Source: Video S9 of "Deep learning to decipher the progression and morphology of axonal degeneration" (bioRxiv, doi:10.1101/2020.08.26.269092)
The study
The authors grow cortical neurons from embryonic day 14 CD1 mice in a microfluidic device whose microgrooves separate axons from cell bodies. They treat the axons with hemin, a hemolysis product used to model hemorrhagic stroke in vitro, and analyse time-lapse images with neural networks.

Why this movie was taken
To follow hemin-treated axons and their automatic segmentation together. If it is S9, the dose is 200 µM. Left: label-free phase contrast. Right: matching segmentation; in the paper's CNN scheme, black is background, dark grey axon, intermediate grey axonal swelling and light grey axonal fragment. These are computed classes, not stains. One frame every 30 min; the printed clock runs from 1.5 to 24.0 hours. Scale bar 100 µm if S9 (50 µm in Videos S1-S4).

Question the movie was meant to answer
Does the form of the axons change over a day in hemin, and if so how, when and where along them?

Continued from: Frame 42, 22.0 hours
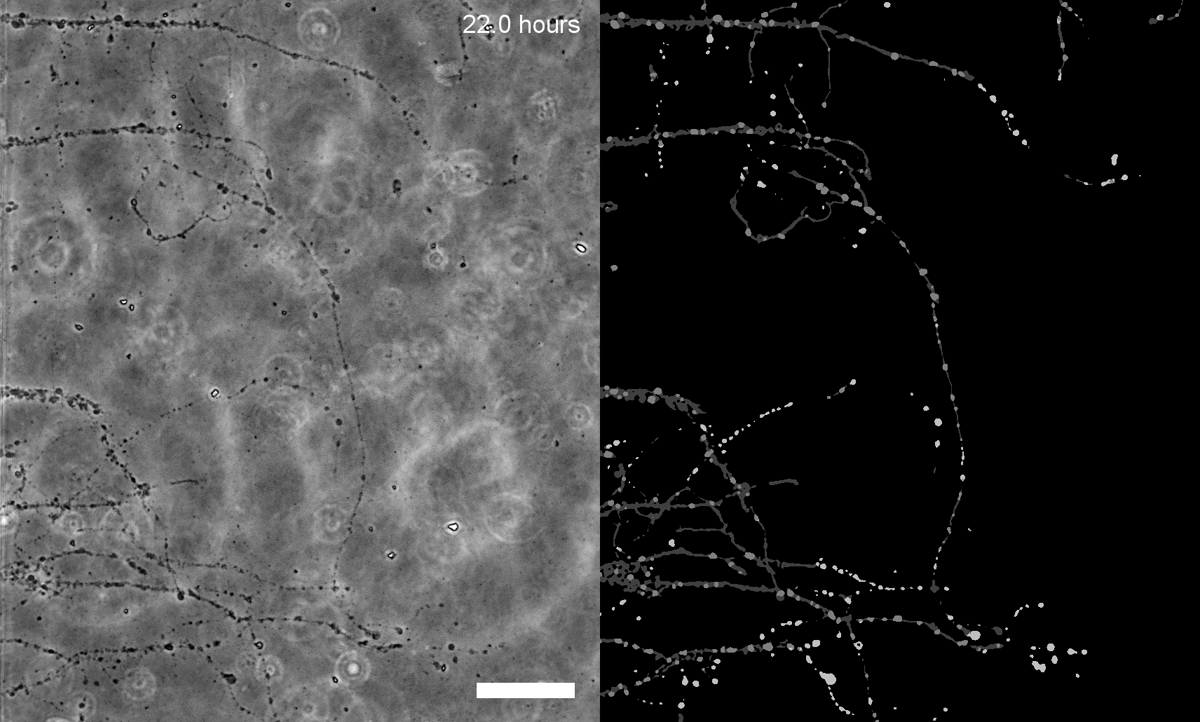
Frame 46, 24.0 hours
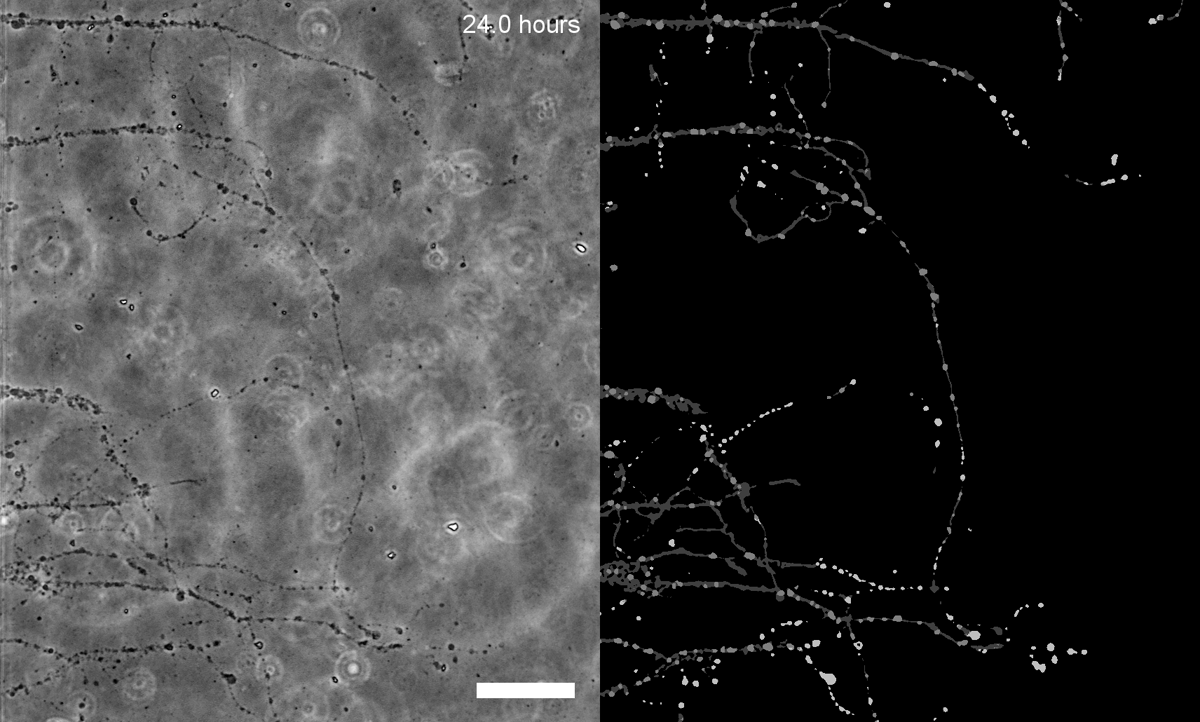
The surviving axons end the day in a slow phase, with no new major branch lost. The main bundles and the long descending axon keep their paths, but as beaded strings: in phase contrast the bundles are rows of rounded swellings, and part of the descending axon is classed as fragments. The short thick axon's distal piece stays in place beyond a lasting gap, or a link too thin to detect.

The place worsening most clearly is the bend of the upper of the lower bundles, where the network now calls fragments beside the gap. Its beads still line up in phase contrast, so thinning between swellings is likelier than proven rupture.

Over the day, then, axons do change form. Swelling rises early and levels off by about 10 h. The area classed as axon falls by about a third, two thirds of that by 11.5 h, while fragments keep accumulating. Thicker shafts last longest as outlines, though outlines do not prove working transport.

The study's vehicle axons, filmed in another field, already carry some swellings but keep extending and branching for the whole day, with almost no fragments. Hemin is therefore the likely cause of most of the breakage and arrested growth here, although one field of each cannot measure its share.

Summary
These distal axons depend on motors carrying cargo along microtubules and on local ATP, so one damaged point can jam traffic or starve the stretch beyond it. At 1.5 h most were continuous but many already carried swellings, and one arching axon was partly broken. Swellings increased until about 10 h, and some slid along their branches. Growth continued at two tips, then stopped at about 6 and 7 h. The uppermost axon failed at a thin link by 5.0 h and broke back a short way; a looping terminal branch broke into dots between 6.0 and 6.5 h. Between 8.5 and 11.5 h the arching axon's distal half, a recently growing neurite and many fine branches were lost. Losses then slowed, falling mainly on side branches and thin links, including the base of the short thick axon from about 17 h. The main bundles and the long descending shaft kept their paths to 24.0 h but became strings of beads, with fragment calls on the descending shaft from about 13 h and at one lower bundle's bend from about 22 h. Caliber, bundling or supply through the grooves probably delays failure, but intact outlines do not prove working transport.

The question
Yes, axons change form. The area classed as axon falls by about a third over the day, two thirds of that by 11.5 h, while swelling rises by nearly half and levels off and fragments keep accumulating. Comparing 1.5 with 7.0 h shows swelling, a broken terminal loop and a failing uppermost axon. By 13.0 h the arching axon and the lower terminals are mostly fragments, and 19.0 and 24.0 h show slower losses in fine branches and thin links. Damage starts at several separate points, at tips and along shafts, often between swellings, and does not sweep evenly toward the cell body. Fragment calls without a visible gap in phase contrast remain uncertain. The upper part of this field is the one shown in the study's 200 µM video, which supports that dose. Vehicle axons in another field kept growing with almost no fragments, so hemin probably causes most of this. There is no pre-treatment frame and only one field of each to compare.

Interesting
1. A broken axon's distal part can outlast the break. The arching axon's distal half survived its broken stretch by at least 7 h, whereas a fine neurite that had grown until 7 h lost its link and fell apart between 9.0 and 11.5 h. The difference is fairly clear, but its cause is not. Laser cutting without hemin, NAD+ imaging and SARM1-deficient axons could test for programmed degeneration.

2. The short thick axon advanced until about 6 h, stopped, then lost its link near the base from about 17 h with its tip still in place. Growth and shaft stability may fail separately. I am moderately sure of the sequence, less of the break. Membrane and microtubule labels, imaged every minute, would test it.

3. Swellings move, and those that could be followed mostly went toward the branch's base or junction. One on the looping branch travelled about 35 µm from 6.0 to 11.5 h and later merged with a neighbour; one on a hanging branch drew back nearly 30 µm from 5.0 to 9.0 h, and the thread beyond it then broke. The movement is clear. Whether dynein pulls the contents back or membrane tension squeezes them is a guess. Labelled mitochondria and lysosomes, a membrane label and dynein inhibition would separate these.

